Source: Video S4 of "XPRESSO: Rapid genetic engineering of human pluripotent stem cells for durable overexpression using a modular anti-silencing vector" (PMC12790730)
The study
The authors insert genes into human induced pluripotent stem cells (hiPSCs) with a Sleeping Beauty transposon vector called XPRESSO (UCOE element, CAG promoter, WPRE element), select with puromycin, differentiate the cells, and test whether the inserted genes are expressed and work.

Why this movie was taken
It shows live cardiomyocytes differentiated from two lines. XPRESSO-CaViar cells carry a fused voltage and calcium indicator (QuasAr2-GCaMP6f); its GCaMP6f part is green and brighter when calcium rises. XPRESSO-Cas9 cells carry Cas9-T2A-EGFP; the green EGFP reports expression of the cassette and is not a calcium sensor. The file is edited, with text cards; the opening card introduces CaViar cardiomyocytes in the differentiation plate. The last frame is a green fluorescence view, probably the Cas9 line, but this is unsure. The number of clips, objective, frame interval, playback speed and scale are not stated.

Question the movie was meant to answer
What does the green fluorescence look like in cardiomyocytes from each line, and does the signal or the cell layer change over time?

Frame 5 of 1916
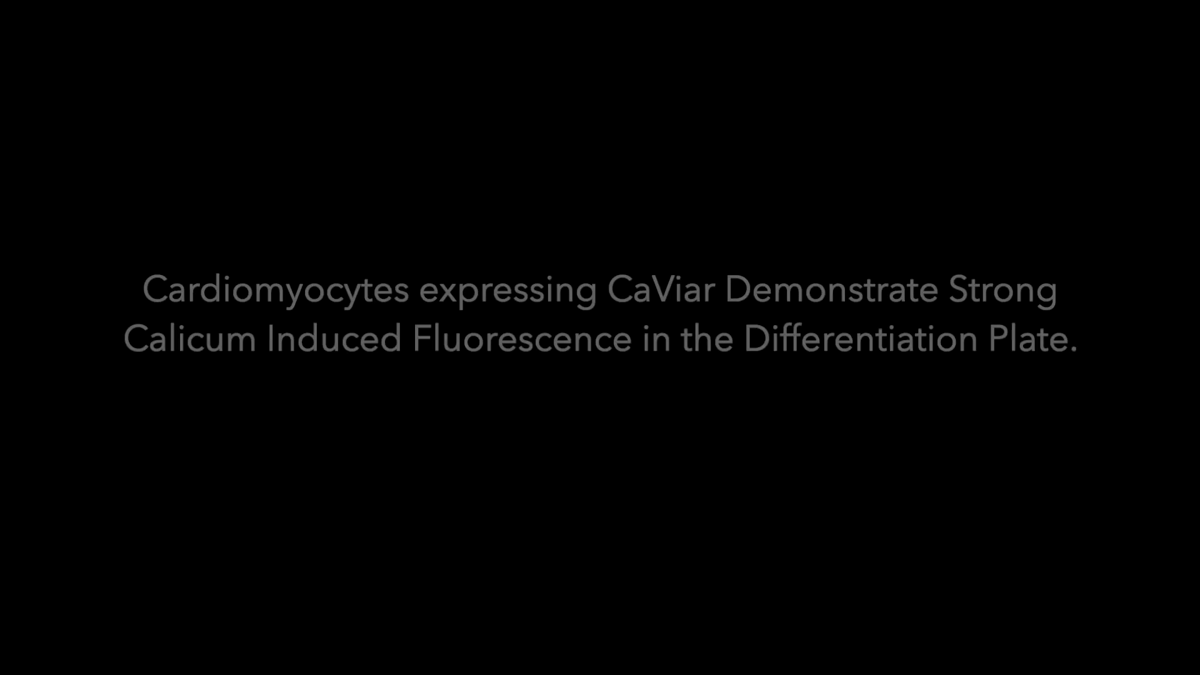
The cells to be filmed are cardiomyocytes differentiated from hiPSCs and still in the plate where they formed. In such cultures, pacemaker-like cells typically depolarise spontaneously and gap junctions pass the action potential to their neighbours. L-type channels then admit calcium, ryanodine receptors release more from the sarcoplasmic reticulum, and calcium binding to troponin lets the myofilaments shorten. SERCA and the sodium-calcium exchanger clear the calcium, and the cells relax. GCaMP6f, fused to QuasAr2 in CaViar, brightens when calcium-bound calmodulin grips its M13 peptide, so each beat should appear as a quick rise and slower decay in fluorescence. Cas9-T2A-EGFP cells offer a useful contrast: their EGFP reports that the cassette is expressed, so any flicker there would more likely come from contraction moving cells through the light path or focus.

The experiment also tests the vector. Transgenes are often silenced during differentiation, and the UCOE is there to keep the CAG promoter's chromatin open, so signal in cardiomyocytes would mean expression survived the change of fate.

No cells are visible yet. The card announces strong calcium-induced fluorescence in CaViar cardiomyocytes, which is the authors' claim; beating, calcium cycling and expression all remain to be seen.

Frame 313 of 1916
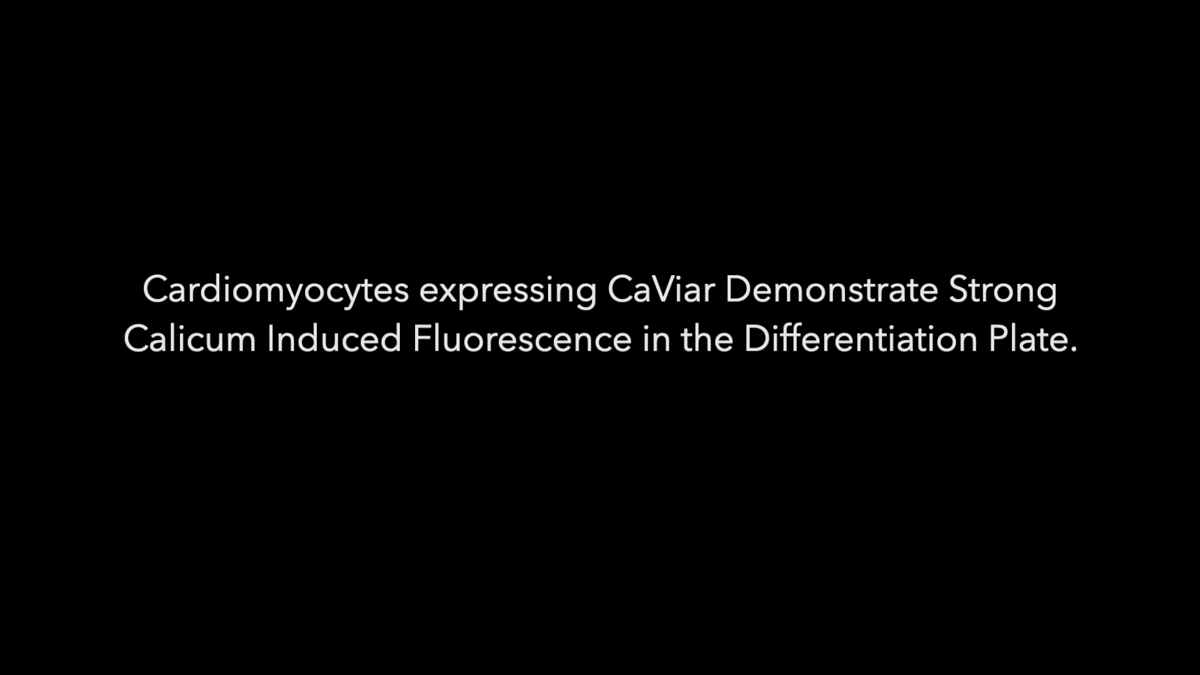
The CaViar cardiomyocytes have still not come into view. The same title card is on screen, so this interval says nothing about their calcium, beating or transgene expression, and the card's brightening is an editing fade rather than a GCaMP6f signal.

The card's phrase "strong calcium-induced fluorescence" does set a test for the cells when they appear. Bright cells alone would show only that the indicator is made, because GCaMP6f has some resting glow and its level depends on expression as well as calcium. To support the claim, the same cells should brighten and dim repeatedly while staying in place and in focus. If the cells are electrically coupled, neighbours should also flash together or in a travelling wave, whereas poorly coupled clusters would probably flash at their own rhythms.

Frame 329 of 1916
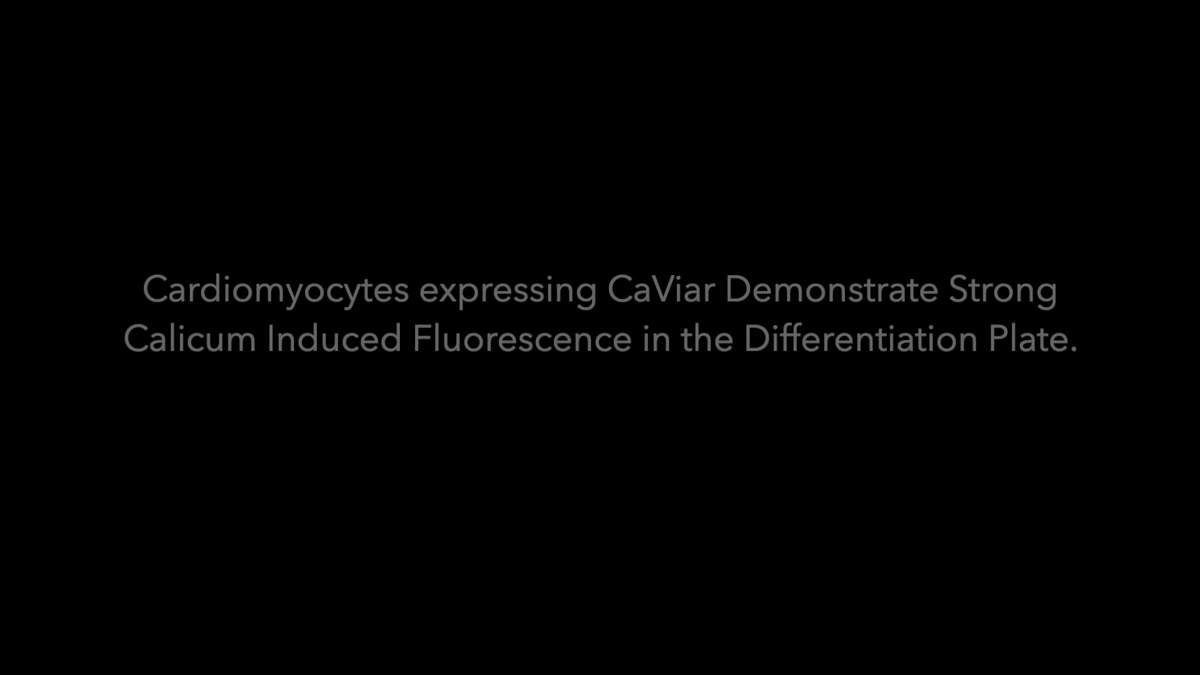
The CaViar cardiomyocytes are still out of view, so this interval gives no evidence about their calcium, beating or transgene expression. Only the title card is dimming, a steady editing fade that probably leads into the first clip.

That matters for reading the cells' first appearance: if the clip also fades in, an initial rise across the whole culture could be editing rather than calcium release. A real GCaMP6f transient should stand out against cells or background that do not change with it, and should recur once the picture has settled. In other hiPSC-cardiomyocyte recordings, the upstroke is faster than the decay, because release through calcium channels outpaces clearance by SERCA and the sodium-calcium exchanger, and the indicator's own slow calcium unbinding stretches the fall further. An even, one-way ramp like this one lacks that asymmetry.

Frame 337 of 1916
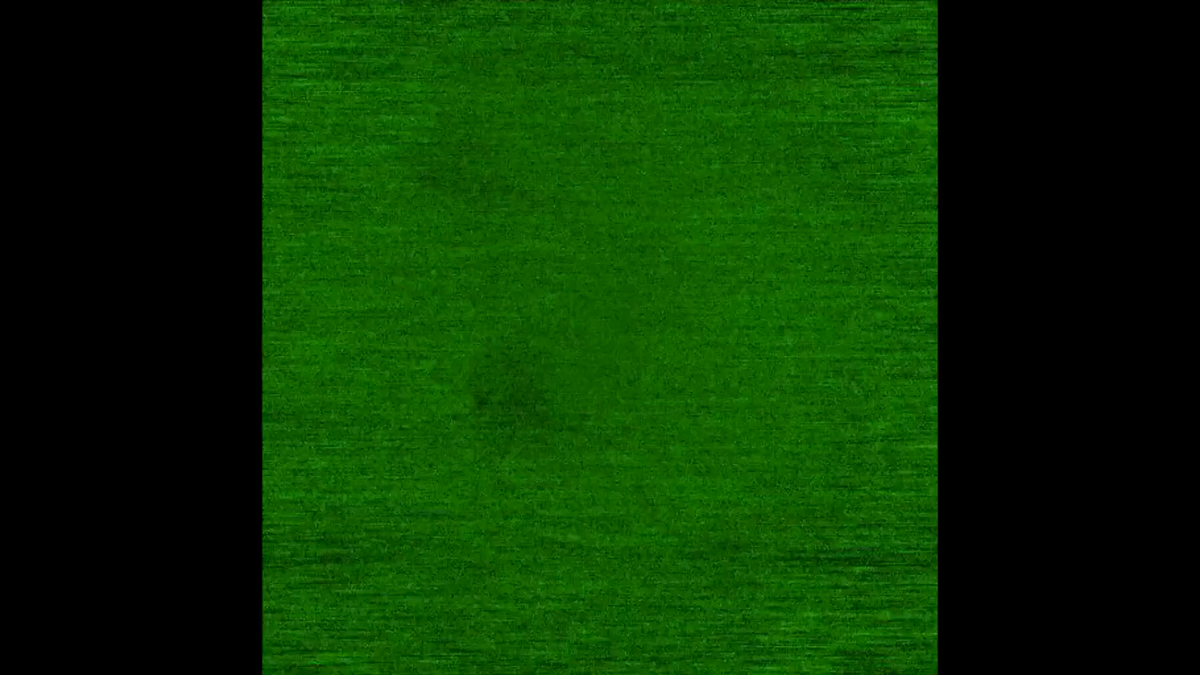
If the cardiomyocytes are in this first live view, they are probably between beats, with calcium low and GCaMP6f dim, but one frame cannot establish that. The culture gives only a faint, nearly uniform glow, without cell outlines or bright clusters, and row-like camera noise dominates, so the signal sits close to the detection floor. In resting cardiomyocytes, SERCA and the sodium-calcium exchanger hold cytosolic calcium near 100 nM, below GCaMP6f's roughly 375 nM affinity, so most of the indicator would be unbound.

The glow could equally be medium autofluorescence or stretched camera background, so it does not yet demonstrate transgene expression. The vaguely darker patch near the middle might be a gap, non-expressing cells or uneven illumination. The abrupt arrival of light is a cut from the blank screen, not calcium release. A later rise in defined cells above this level would support the resting-state reading.

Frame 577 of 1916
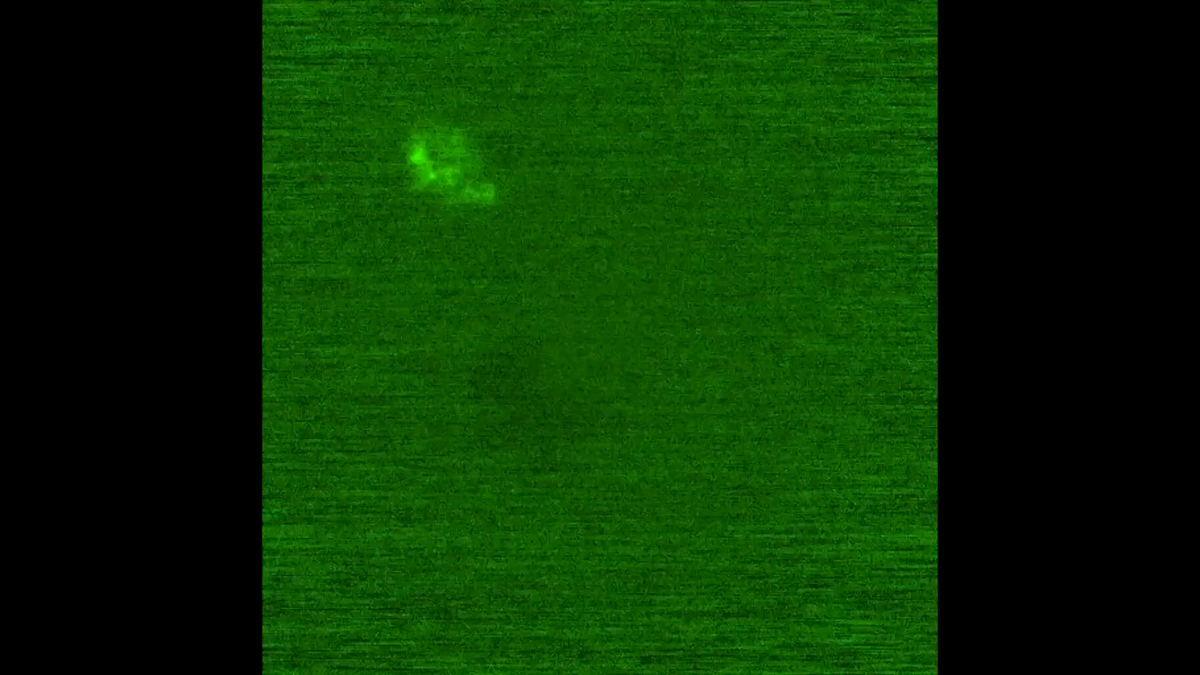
Separate groups of CaViar cardiomyocytes are now firing calcium transients, and GCaMP6f reports each one as a local flash. The larger cluster, where the dark patch lay, fires first; a smaller, rounder cluster follows before the first has faded, and the order then repeats. A faint third patch at the field edge also fires twice. Each cluster reaches much the same height both times, about three times its resting brightness, and the surrounding glow does not rise with it, so editing cannot explain this and contraction alone is unlikely to.

Within each cluster the signal travels. In the larger one it first enters at a narrow arm and takes about 20 frames to reach the far side; at the next firing, the arm and a spot in the body light almost together. In the smaller one it sweeps from the same flank both times. This is what cell-to-cell conduction through gap junctions should produce, with pacemaker-like cells probably near the starting points. The filled flash and later patchy ring are therefore early and late phases of one transient. Locally, the rise is somewhat quicker than the fall, as expected for calcium release and clearance.

The smaller cluster trails by about 25 frames, then 41, so one fixed conduction delay does not link them well; separate pacemakers are likelier. The dark patch was probably this larger cluster at rest.

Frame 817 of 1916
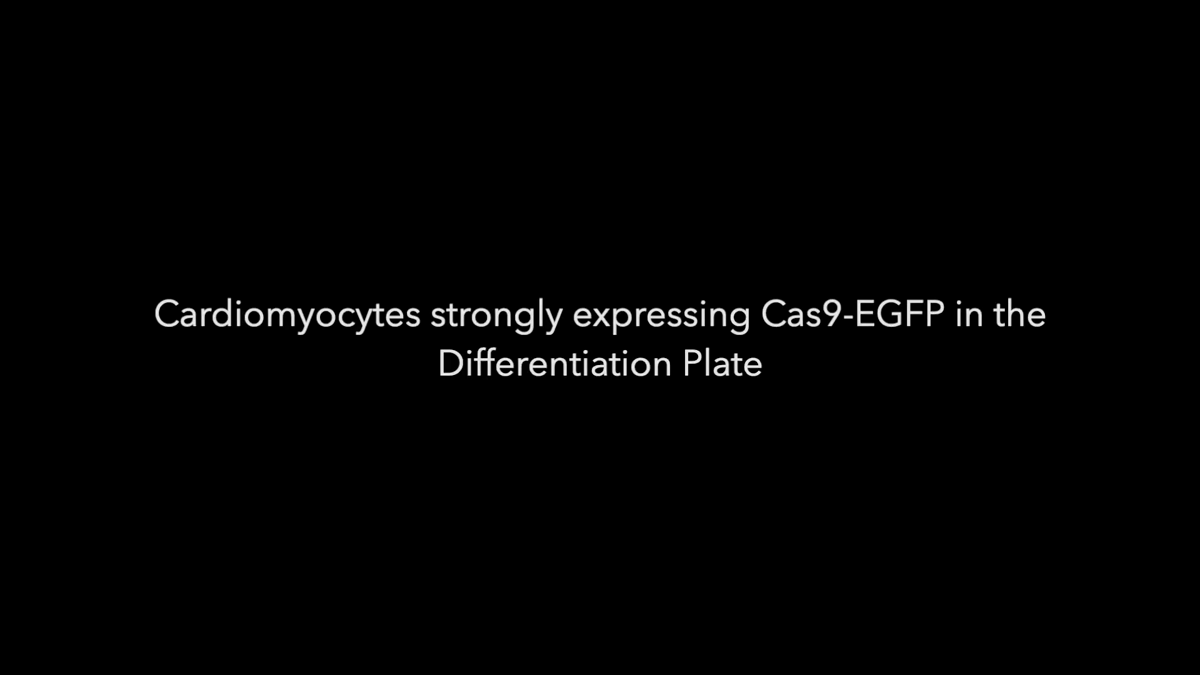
The CaViar clusters keep cycling calcium until their clip ends, each at its own pace. Across the clip the larger cluster fires every 120 to 136 frames and the smaller one every 132 to 148, while the faint edge patch fires faster, about every 90 to 110. The smaller cluster's lag behind the larger one has now stretched to about 53 frames, so their transients no longer overlap. Such a drift is expected from separate pacemakers with little electrical coupling; a conduction delay that lengthens with each beat is possible but less likely, and would not explain the edge patch. In other work, separate human stem-cell-derived cardiomyocyte clusters also beat at different intervals and synchronised only after being brought into contact (PMC8178324).

The larger cluster's starting point also moves. One transient begins in its main body and spreads outward into the arm; the next begins in the arm again. Several cells in it can therefore probably act as pacemaker, and the earliest to reach threshold leads. The smaller cluster still starts from its usual flank.

At rest, both clusters look slightly darker than their surroundings. That supports the thick-aggregate reading and suggests the general glow comes mainly from medium or detector background, with resting GCaMP6f contributing little.

The card now introduces the Cas9 line, with strong expression still to be seen. T2A should release EGFP separately from Cas9, so its glow should persist between beats.

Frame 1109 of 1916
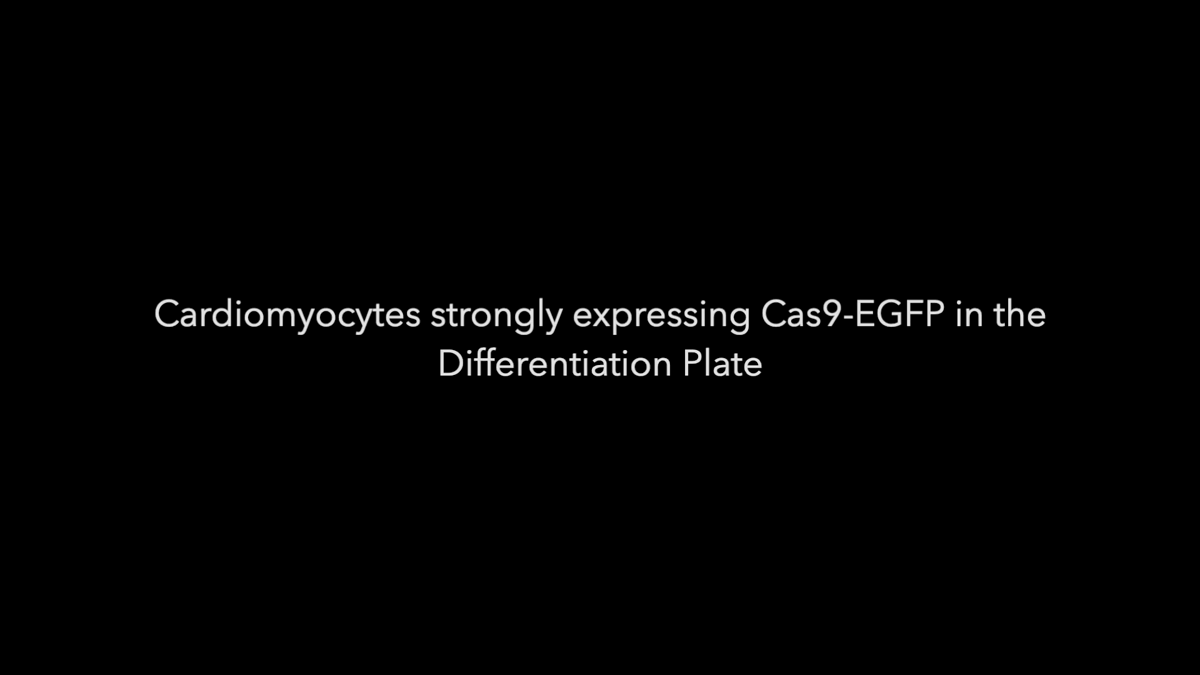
The Cas9 cardiomyocytes have not yet appeared, so this interval says nothing about their EGFP or beating; only the title card brightens and then dims slightly, an editing fade.

The card's "Cas9-EGFP" could suggest a fusion, but the cassette is Cas9-T2A-EGFP. Most EGFP should therefore be a free protein filling cytoplasm and nucleus, while Cas9, if it carries the usual nuclear localisation signals, would gather in nuclei. The glow would show that the shared transcript is made and translated to its end, but not where Cas9 is or whether it cuts DNA.

CAG is active in most cell types, so any non-myocytes left in the plate could glow too; rhythmic movement would pick out the cardiomyocytes. EGFP normally lasts about a day in cells, far too long to be made and lost with each beat, so clusters should stay lit at rest, unlike the CaViar clusters.

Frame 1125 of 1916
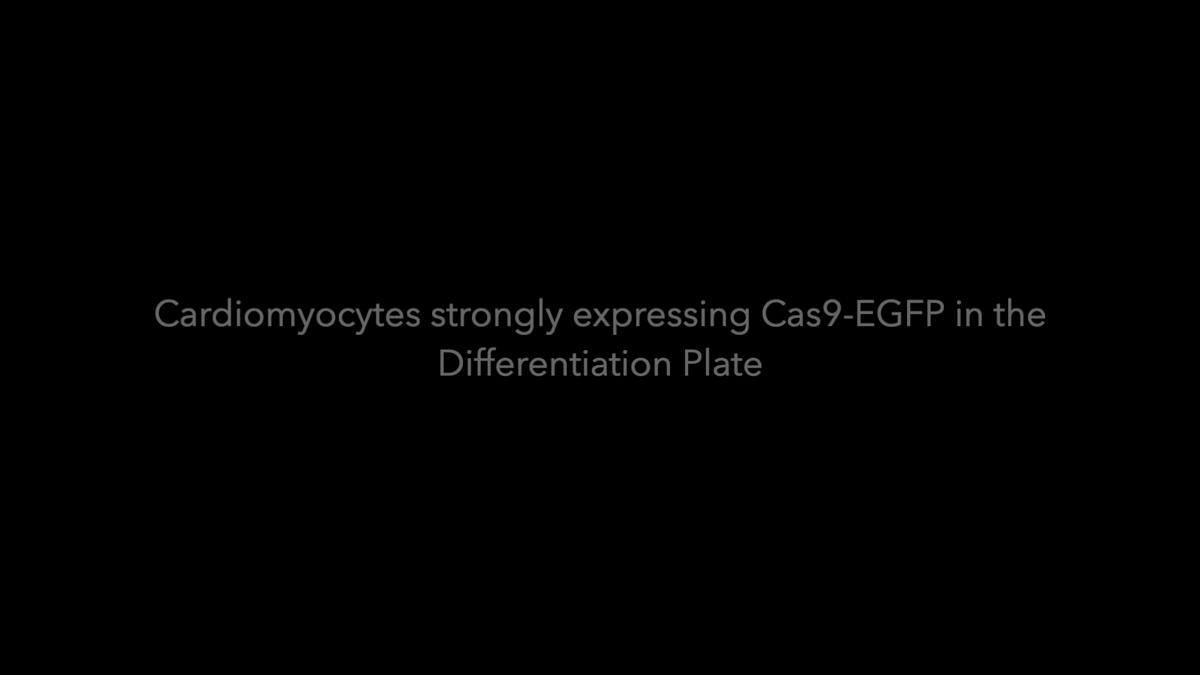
The Cas9 cardiomyocytes remain out of view. Only the title card dims, so this interval adds no evidence about EGFP expression or beating.

When the cells appear, their brightness should not be compared directly with the CaViar clusters as a measure of how well the cassette is expressed. EGFP fluoresces constantly once its chromophore has matured, whereas GCaMP6f stays mostly dim until calcium binds, so equal amounts of the two proteins would give very different resting glow; exposure may also differ between clips. Spread across the culture would be more informative: widespread, lasting EGFP would fit an active cassette in most cells, while dark cells beside bright ones could mean silencing, lower copy number or simply a thinner layer. If these cells contract, their edges should shift and the tissue may bunch up, changing local brightness modestly without any change in EGFP itself.

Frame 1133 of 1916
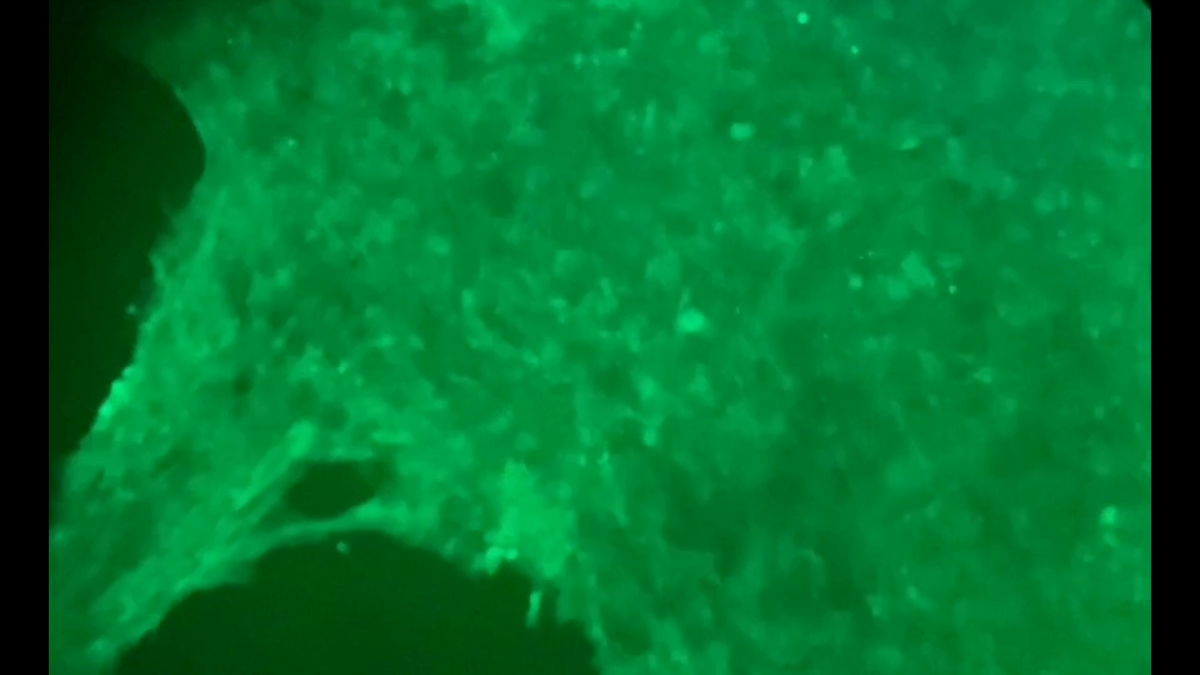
The Cas9 cardiomyocytes form a continuous sheet, and EGFP glows across nearly all of it, so the cassette appears to have stayed active in most cells through differentiation. The cell-free gaps give a built-in background: they are much darker than the tissue, so most of the glow must come from the cells, which the CaViar clip's hazy background could not show. Brighter cells and patches lie among dimmer ones, reflecting either expression differences or thickness, since out-of-focus layers add light. The small, very bright dots may be rounded or dying cells.

The sheet is probably under tension. Its gap borders curve inward like a stretched membrane, and elongated cells line up along the narrow bridge between gaps, as expected when actomyosin pulls between anchored points. Such tension can come from cardiomyocytes or accompanying stromal cells, so it does not prove beating.

The sudden appearance is a cut; whether the EGFP persists while the tissue moves remains to be seen.

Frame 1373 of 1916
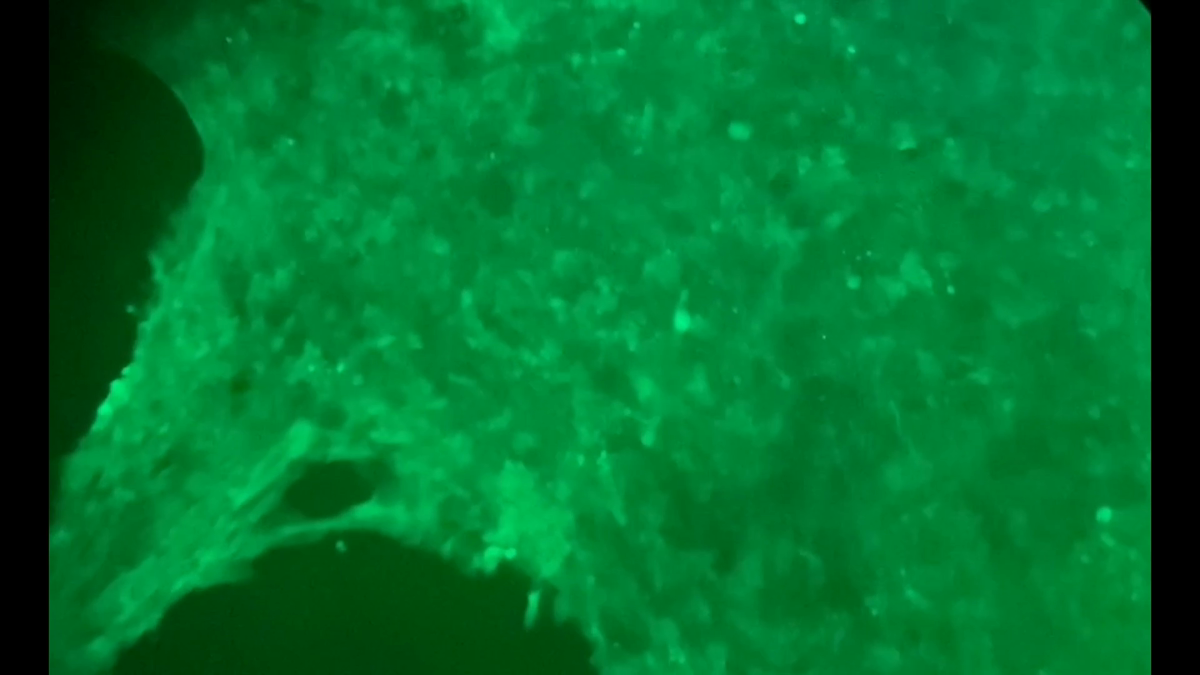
The Cas9 sheet is beating: it contracts and springs back five times in this interval, once every 48 frames, while its EGFP stays lit. At each beat the tissue shifts away from the gap beyond the bridge by about 1% of the field width, nearly twice that close to the rounded border, which bulges into its own gap. The bridge and the far gap's border barely move, so a stage shift would not explain this. Cardiomyocytes probably shorten and pull on an elastic sheet held at its anchored borders, and adhesions and matrix store the strain that restores it. Non-beating cells could be dragged along, as weaker regions are in other human stem-cell-derived cardiomyocyte clusters (PMC6203247).

The movement passes across the sheet. The rounded border goes first, the middle follows about 7 frames later and the far side about 15 frames later, roughly a third of a cycle.

No area goes dark as the CaViar clusters did. Patches of tissue followed as they move change brightness by only about 2% per beat, fitting EGFP's independence from calcium. One bright round cell becomes smaller and brighter while creeping toward a thin fibre beside it that was already there; it is probably rounding up or loosely attached.

